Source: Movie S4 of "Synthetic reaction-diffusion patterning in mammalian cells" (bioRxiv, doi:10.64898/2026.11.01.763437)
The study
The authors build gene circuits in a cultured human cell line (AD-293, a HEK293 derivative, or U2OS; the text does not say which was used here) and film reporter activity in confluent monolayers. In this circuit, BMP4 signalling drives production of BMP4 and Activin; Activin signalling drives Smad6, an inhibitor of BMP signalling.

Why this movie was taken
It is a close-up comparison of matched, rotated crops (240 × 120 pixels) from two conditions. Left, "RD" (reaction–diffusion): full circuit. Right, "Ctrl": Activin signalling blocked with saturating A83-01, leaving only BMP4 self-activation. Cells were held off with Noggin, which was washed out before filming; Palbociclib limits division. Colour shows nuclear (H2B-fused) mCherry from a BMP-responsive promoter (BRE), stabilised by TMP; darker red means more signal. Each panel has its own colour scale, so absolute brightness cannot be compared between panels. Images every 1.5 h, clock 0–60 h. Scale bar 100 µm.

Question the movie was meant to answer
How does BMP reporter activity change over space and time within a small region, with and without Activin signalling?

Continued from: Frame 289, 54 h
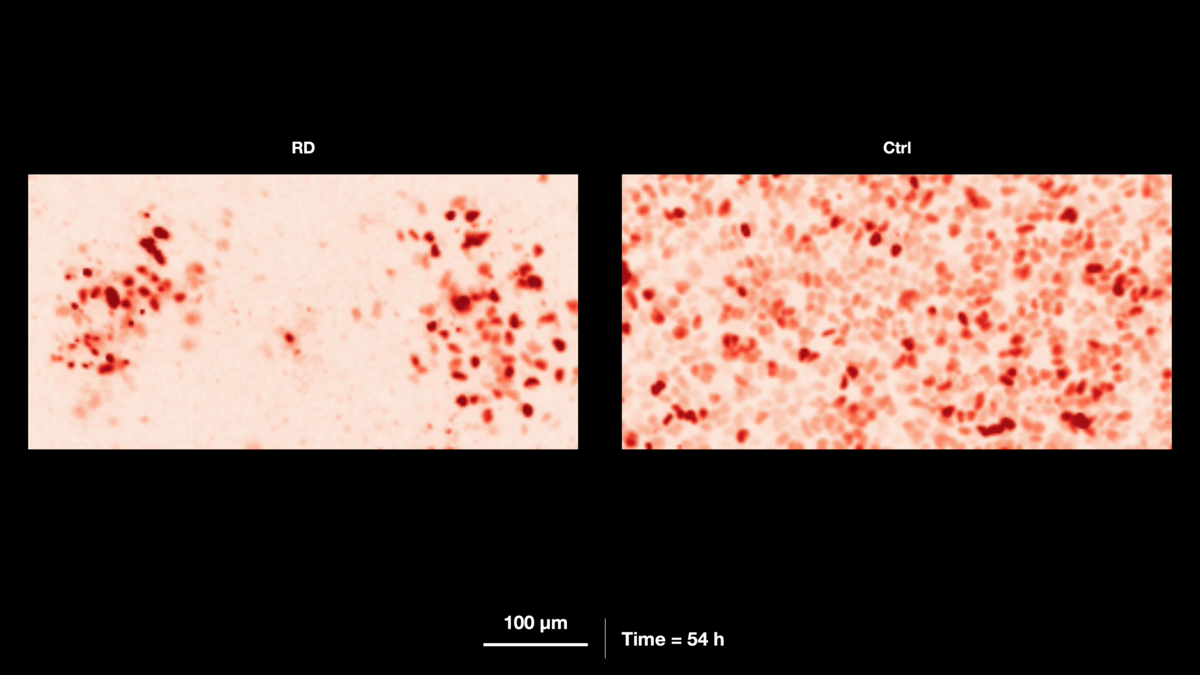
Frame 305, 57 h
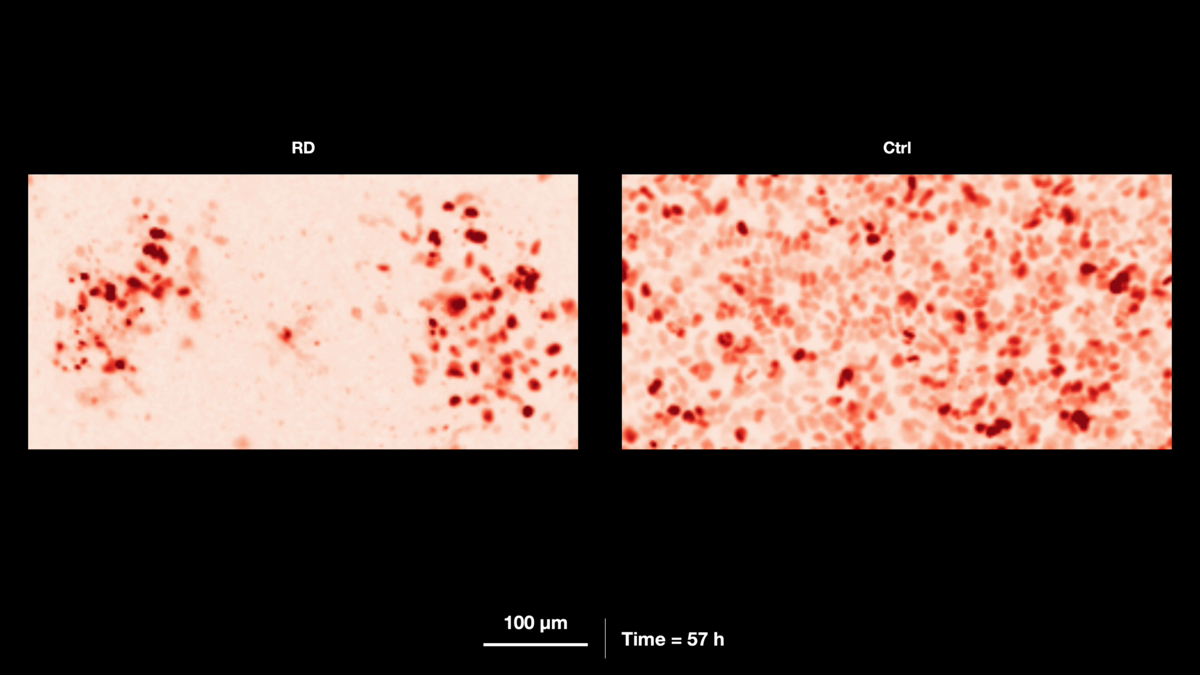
The full-circuit cells hold their two active territories, with the broad gap still quiet. In the group nearest the edge, a few weak nuclei strengthen along the gap-facing flank and one small nucleus strengthens just beyond it, so BMP4 recruitment or cell movement is still nudging that margin. The opposite group becomes patchier: compact nuclei stay strong on one side, while another part thins into small, paler bodies. Reporter sharing after division, dying cells or local loss of signalling could each explain that.

The compact nucleus in the fading central group changes shape but stays strong, and its total reporter does not fall. The faint branching signal around it belongs to the weak, flattened nuclei of the old group rather than to projections from this cell. A lone cell rebuilding its BMP response is therefore plausible, although overlap with neighbours could add to its signal.

The Activin-blocked sheet continues to strengthen gradually, so self-activation has not reached a plateau. Its cells can still divide: a closely paired set of chromatin plates at 55.5 h, and another pair nearby about 20 µm apart at 57 h, look like anaphase or telophase. Their condensed H2B darkens them without requiring more BMP signalling.

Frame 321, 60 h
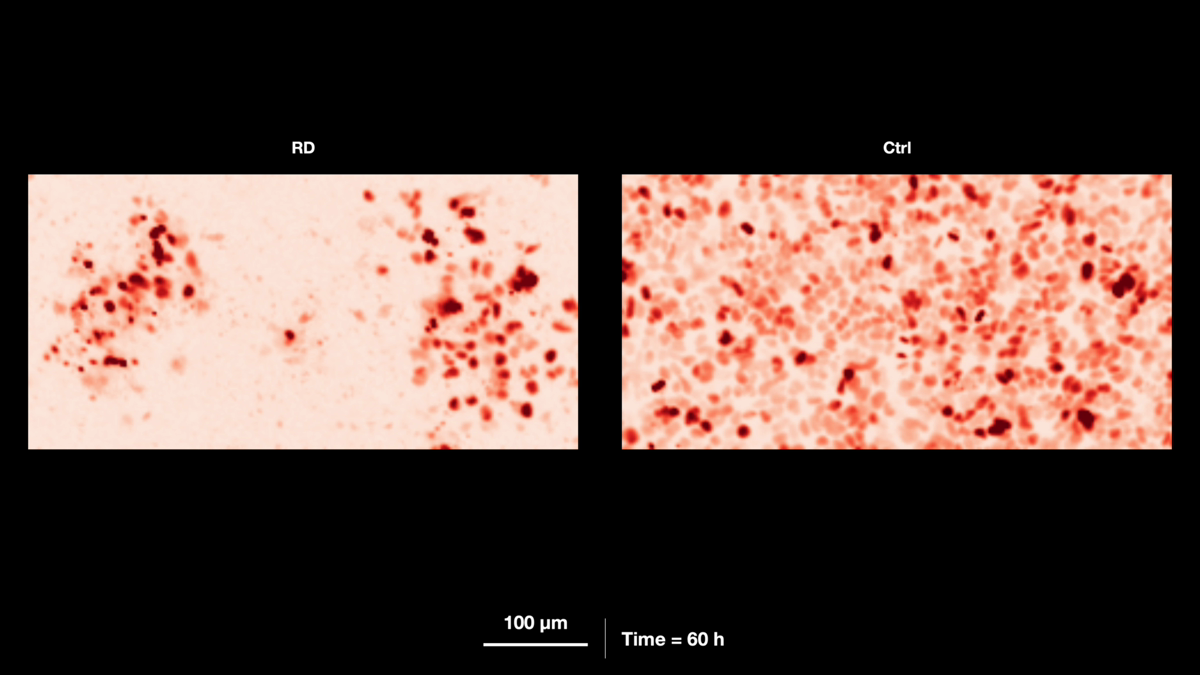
By 60 h the full-circuit cells have kept two active territories with a quiet gap about 200 µm wide, while Activin-blocked cells remain an almost continuous, uneven sheet that is still gaining signal. This contrast supports Activin, probably through Smad6, limiting BMP4's spread, although one crop cannot establish a pattern wavelength.

The boundaries are still being adjusted. In the group away from the edge, several gap-facing nuclei strengthen while its far side remains fragmented. Opposite, the nucleus beyond the other group's flank becomes strong by 60 h, through activation, movement or compaction. In the failed central group, the one strong nucleus darkens further and its total reporter is nearly half as high again as at 51 h, which fits a single cell rebuilding its response better than a shrinking, dying one. A neighbour about 20 µm away also darkens, mostly by compacting, so a revived BMP source is possible but unproven.

Activin-blocked cells show several fresh pairs of narrow, condensed chromatin plates 15–20 µm apart, probably anaphase or telophase. Palbociclib is therefore slowing division incompletely at best, and daughters keep sharing their reporter even as the sheet strengthens.

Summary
Each cell is built to make BMP4 in response to BMP4, so active cells can recruit neighbours, and to make Activin, which induces Smad6 and restrains BMP signalling in cells that receive it. After Noggin washout, both populations start dark. Full-circuit cells activate as scattered individuals by 7.5 h, and local recruitment assembles three groups by 15 h, which persist at 22.5 h. The groups then diverge: the two outer ones strengthen, while the central one fades from about 24 h. From about 30–40 h the outer groups also recruit cells at their margins; later they loosen, divide and fragment in places, yet keep a quiet gap about 200 µm wide through 60 h.

With Activin signalling blocked, BMP4 self-activation begins as weak, scattered nuclei, fills most gaps between 22.5 and 37.5 h, one corner last, and becomes an almost continuous, uneven sheet. It slows after about 42 h but is still strengthening at 60 h, with no plateau reached. Stabilised H2B-mCherry records accumulated response, so falls in signalling appear late and mix with dilution by division.

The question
With Activin signalling, BMP reporter activity becomes confined to lasting territories with quiet cells between them; without it, activity spreads through nearly the whole field. The movie answers the descriptive question clearly for these crops: 22.5 h shows groups against scattered weak nuclei, 37.5 h shows gaps held against gaps filled, and 54–60 h shows the difference persisting. It answers the mechanism only partly, since neither Activin response nor Smad6 is shown here. The companion wide-field movies of the same wells, on a common scale, help. The full-circuit well activates first and the blocked well overtakes it after about 24–27 h, so the contrast is not a display effect. An Activin-responsive reporter rises from about 9–15 h, at 30 h falls to half roughly 100 µm beyond BMP-active cells, later covers this crop's gaps, and is almost absent under A83-01. That fits longer-range Activin inhibition, but Smad6 remains unseen, A83-01 also blocks TGF-β receptors, and two groups in one chosen crop cannot establish a regular spacing.

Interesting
1. The smallest, central group fades between stronger neighbours. Groups may need a minimum size, or lose to Activin from others. In the companion movie, Activin response over this group at 45 h is lower than around the outer groups, so it is not simply the most inhibited place; too little BMP4 may matter as much. One cell there regains strong signal after about 51 h. The fading is clear; the cause is uncertain. Seeding groups of different sizes and spacings, or ablating a neighbour, would separate these explanations.

2. A solitary cell strongly active by 30 h recruits no visible neighbours. Its total reporter peaks around 31.5 h and falls by about a third before it divides near 46.5 h, then falls further in its daughters. One cell's BMP4 may be too weak against Smad6 restraint. Confidence is low from one case, and bleaching or focus could contribute. Adding A83-01 locally or late, with a constitutive nuclear marker and a live Smad1 reporter, would test this.

3. Small, fragment-like bodies accumulate in the full-circuit groups from about 28.5 h, when one nucleus scatters into tiny pieces, and most conspicuously in one outer group after 49.5 h. Prolonged circuit activity may stress or kill cells, and losing BMP4 sources could reshape a territory. Confidence is low to moderate, since division and crowding also yield small nuclei and the dense control sheet would hide debris. Live caspase and membrane markers, compared with cells carrying the reporter alone, would test this.

